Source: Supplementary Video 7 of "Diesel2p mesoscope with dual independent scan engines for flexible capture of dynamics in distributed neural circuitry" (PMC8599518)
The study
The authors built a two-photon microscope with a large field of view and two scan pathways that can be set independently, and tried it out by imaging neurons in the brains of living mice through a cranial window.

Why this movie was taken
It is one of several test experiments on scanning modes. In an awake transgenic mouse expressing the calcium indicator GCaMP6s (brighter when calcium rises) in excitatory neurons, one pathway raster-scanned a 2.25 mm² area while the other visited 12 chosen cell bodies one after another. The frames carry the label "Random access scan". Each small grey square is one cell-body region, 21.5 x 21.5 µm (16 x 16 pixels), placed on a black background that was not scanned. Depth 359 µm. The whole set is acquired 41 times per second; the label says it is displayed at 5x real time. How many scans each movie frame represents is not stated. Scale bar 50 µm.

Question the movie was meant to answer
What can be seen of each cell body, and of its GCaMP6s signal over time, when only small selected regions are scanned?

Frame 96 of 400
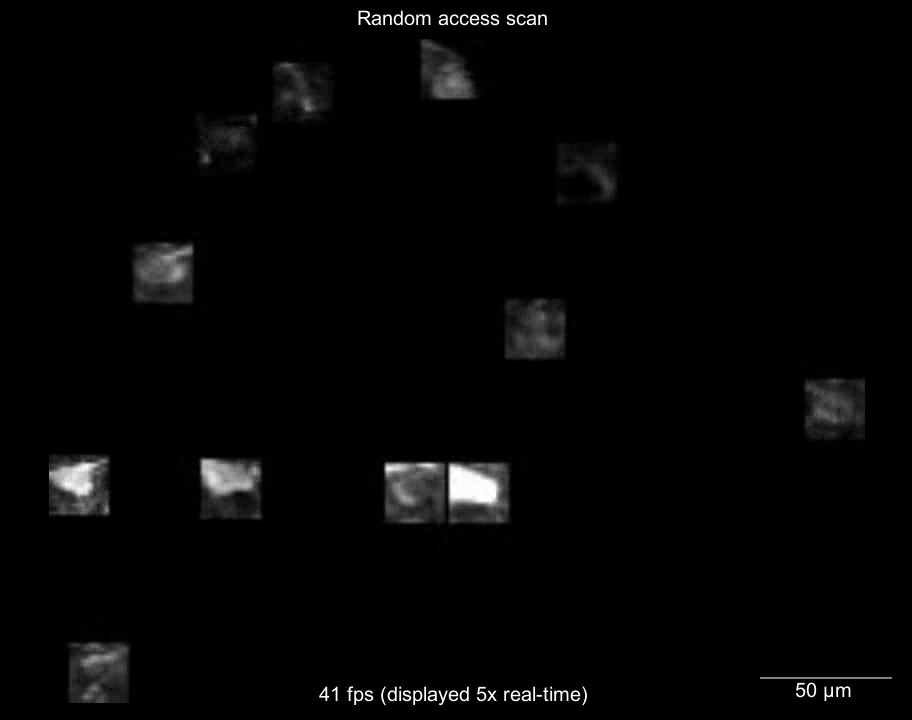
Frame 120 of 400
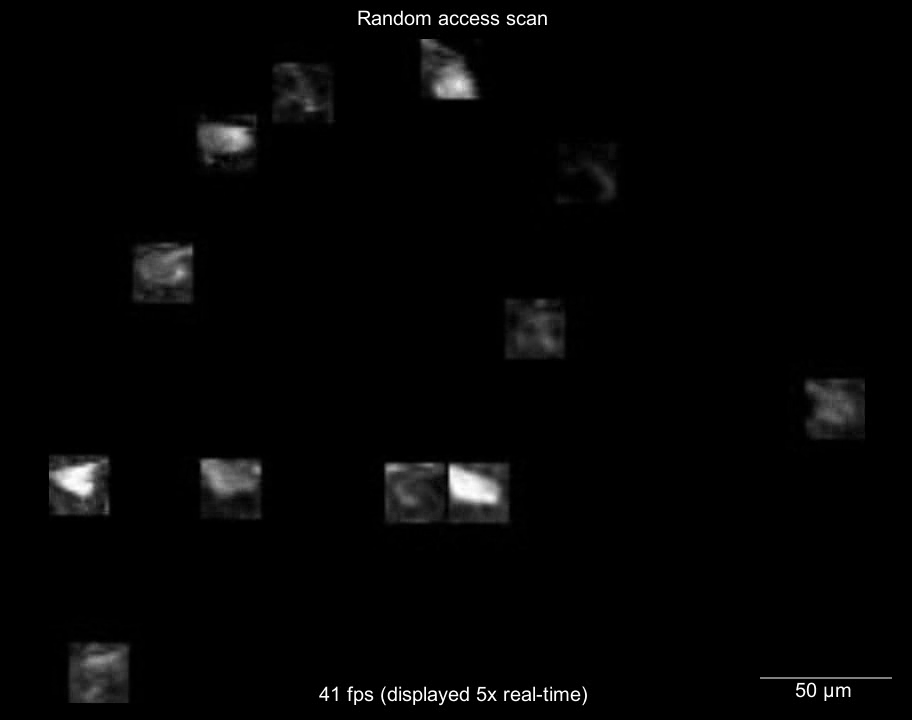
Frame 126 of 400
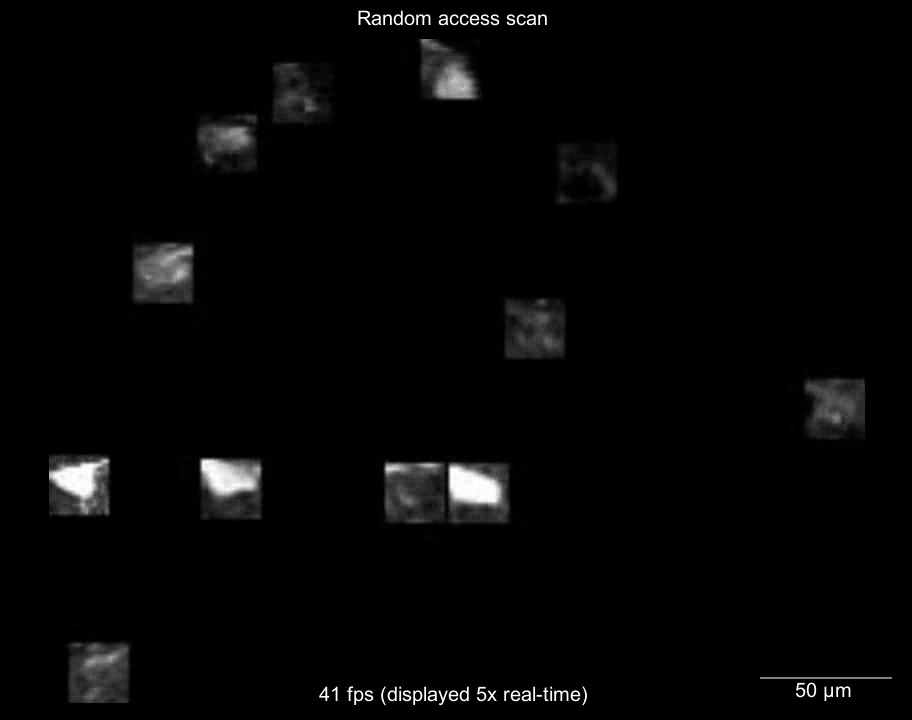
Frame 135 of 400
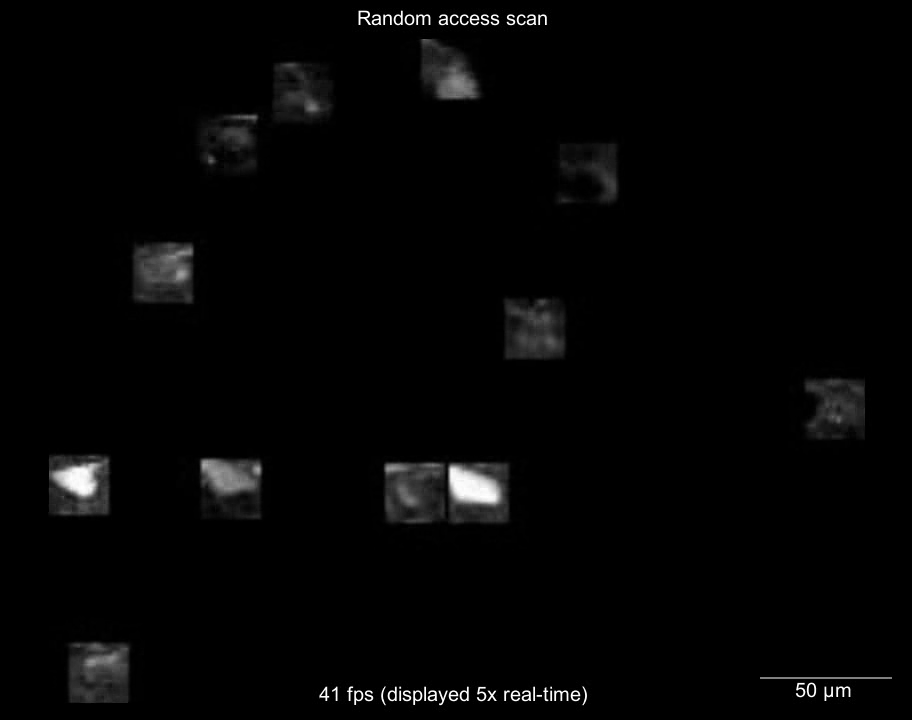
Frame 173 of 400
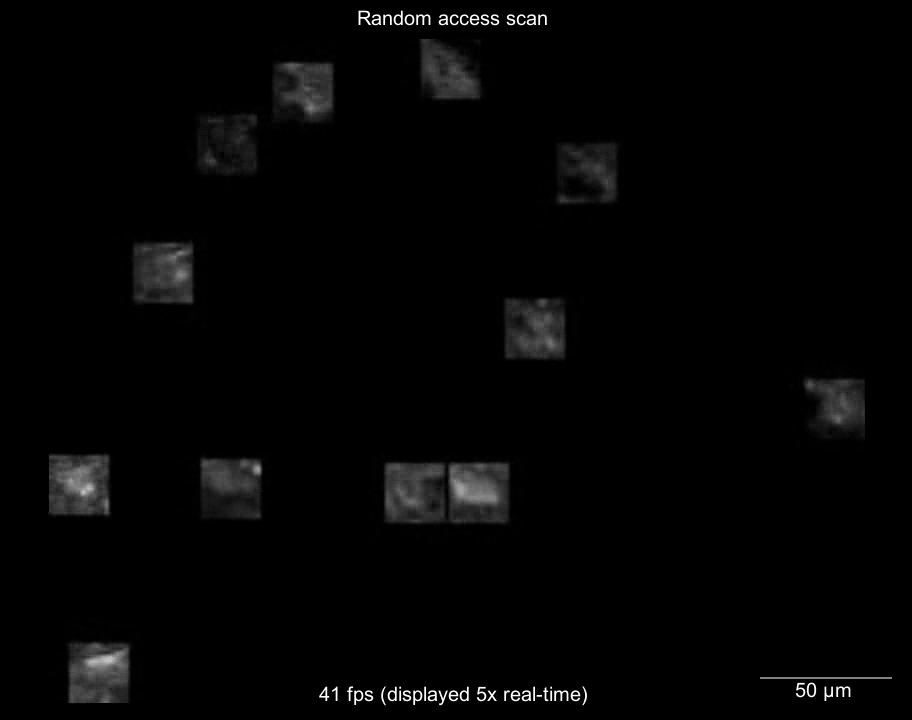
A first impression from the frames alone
The same neuron shows a long calcium plateau once and a much shorter event later, so slow indicator alone does not explain the plateau. Seen: the soma is near saturation from about frame 84 to beyond 137, with a slight dip by 120 and a refill by 123. The second event starts at 381-382, shows internal shading by 393 and is clearly dimmer by 400. Established: GCaMP6s decay depends on calcium load, buffering and expression, and expression should not change within one short recording. Inference: a fixed property such as high expression or nuclear indicator should slow both events alike. The difference favours a sustained firing bout in the first event, perhaps driven by persistent input or an intrinsic plateau. Display saturation could still hide a much larger first peak with ordinary decay.

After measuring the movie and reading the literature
Long calcium "plateau" is several ordinary flashes overlapping
One neuron that seemed to stay lit for a long time, and later lit up only briefly, had in fact flashed about four times in quick succession the first time; the display was too bright to show the gaps, and the later flash is cut off by the end of the movie.

Limits first: this is one cell and two events. No spikes were recorded, and the second event is cut off by the end of the file. That both events decay at the same speed fits most, but not all, of my settings.

A calcium indicator reports spikes as a fast rise and a slow fall. If new activity comes before the last fall has finished, the signals stack. If the display is also clipped at white, a stack looks like a flat plateau. That is what happened here.

The first reader saw the right-hand cell stay white from frame 84 to beyond 137, and a shorter flash from 381. The clipping is real. But the rim of the soma never clips, and there the plateau breaks into peaks at frames 85, 95, 107 and 124. The third is weak and coincides with a rise in background, yet four onsets still fit better than three (AIC 382 against 397). The reader's slight dip and refill was the fourth peak.

Is the later event really shorter? The file stops 17-18 frames after its peak. From their last large onsets, both events stay above the same level for 14 frames. Decay is 15.5 frames (13-19) in the first event and 14.5 (11-20) or 12 (8-16) in the second; planted slow and fast events were told apart. Of six soma-edge settings, one makes the second event faster and five do not; none of six streak settings shows a difference. So a different decay is not shown, and a modest one is not excluded.

The paper's Fig. 3d, with neuropil subtracted and no clipping, has the same sequence in its second Pathway 2 row: four stacked peaks, then an isolated transient that decays after the movie ends. Eight of eight tiles with detected onsets match a row. A time scale taken from the other seven predicts this cell's five peaks within two frames, which no random set of 200,000 achieved. The peaks were read by eye.

The reader's reasoning is half right. A fixed slow indicator does not explain the long event, and repeated activity does. There is no evidence for a sustained or intrinsic plateau potential, since the signal falls between peaks; weak firing in between is untested. Stacked transients also occur in both other movies opened, and the spike-to-fluorescence relation is measured in PMC8060029. The finding is ordinary and already plotted. The practical lesson is not to read durations from a clipped display.

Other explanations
1) One sustained plateau potential or continuous firing: against, the signal falls by about half or more between several peaks. Weak firing between peaks is not excluded (local decay 22.7 frames, CI 16-42, after onset 2). About 5%.
2) Much larger hidden first peak with ordinary decay: against, unclipped edge peaks 74, 88, 70 and 80 in event 1 and 77 in event 2, and similar heights in Fig. 3d. About 1%.
3) Decay that truly differs between events: 1 of 6 soma-edge settings supports it, 5 of 6 and 6 of 6 streak settings do not, and the streak's direction is inconsistent. About 15-20%, and compatible with stacking.
4) Motion, focus, brightness or pathway crosstalk: background averages 45-49 before and in three of the four peaks (59 in the third) and 42 in event 2, and the rise is confined to soma and streak; the supplement text reports minimal crosstalk. Under 2% for the event as a whole; part of the third peak may be background.
5) High expression or nuclear indicator: unnecessary once the plateau is resolved; the isolated event in the same cell decays in a couple of seconds. Under 1%.

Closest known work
PMC8599518 (source, opened): plots the unclipped trace of what is evidently this cell. Same data; nothing is left as new except noting that the clipped video hides the peaks.
PMC8060029 (opened), nearest outside paper: cell-attached recording with imaging, 21 Emx1-s GCaMP6s neurons. Peak fluorescence rises about linearly with 1-5 spikes, and events had to be separated from adjacent ones before analysis. Same: indicator, Emx1-Cre. Differs: spikes measured; bursts above 5 spikes excluded; different reporter cross.
PMC5604087 (abstract only): aberrant large synchronous events in some GCaMP6 lines; not tested here.
PMC6974354 (abstract only): somatic and dendritic GCaMP6s signals highly coupled; relevant only to the streak.

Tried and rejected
First crop missed the tiles (redone). The left-tile streak as an unsaturated proxy: reaches 248, used only as a secondary check. Single slow decay for event 1 (AIC 557) and three onsets (397) against four (382). A fifth onset near 146: amplitude 2, no gain. Assumption that the figure trace spans exactly the movie: wrong. A firm claim of identical decay: narrowed, because 1 of 6 soma-edge settings goes against it. Co-activation with other cells: mixed, not claimed.

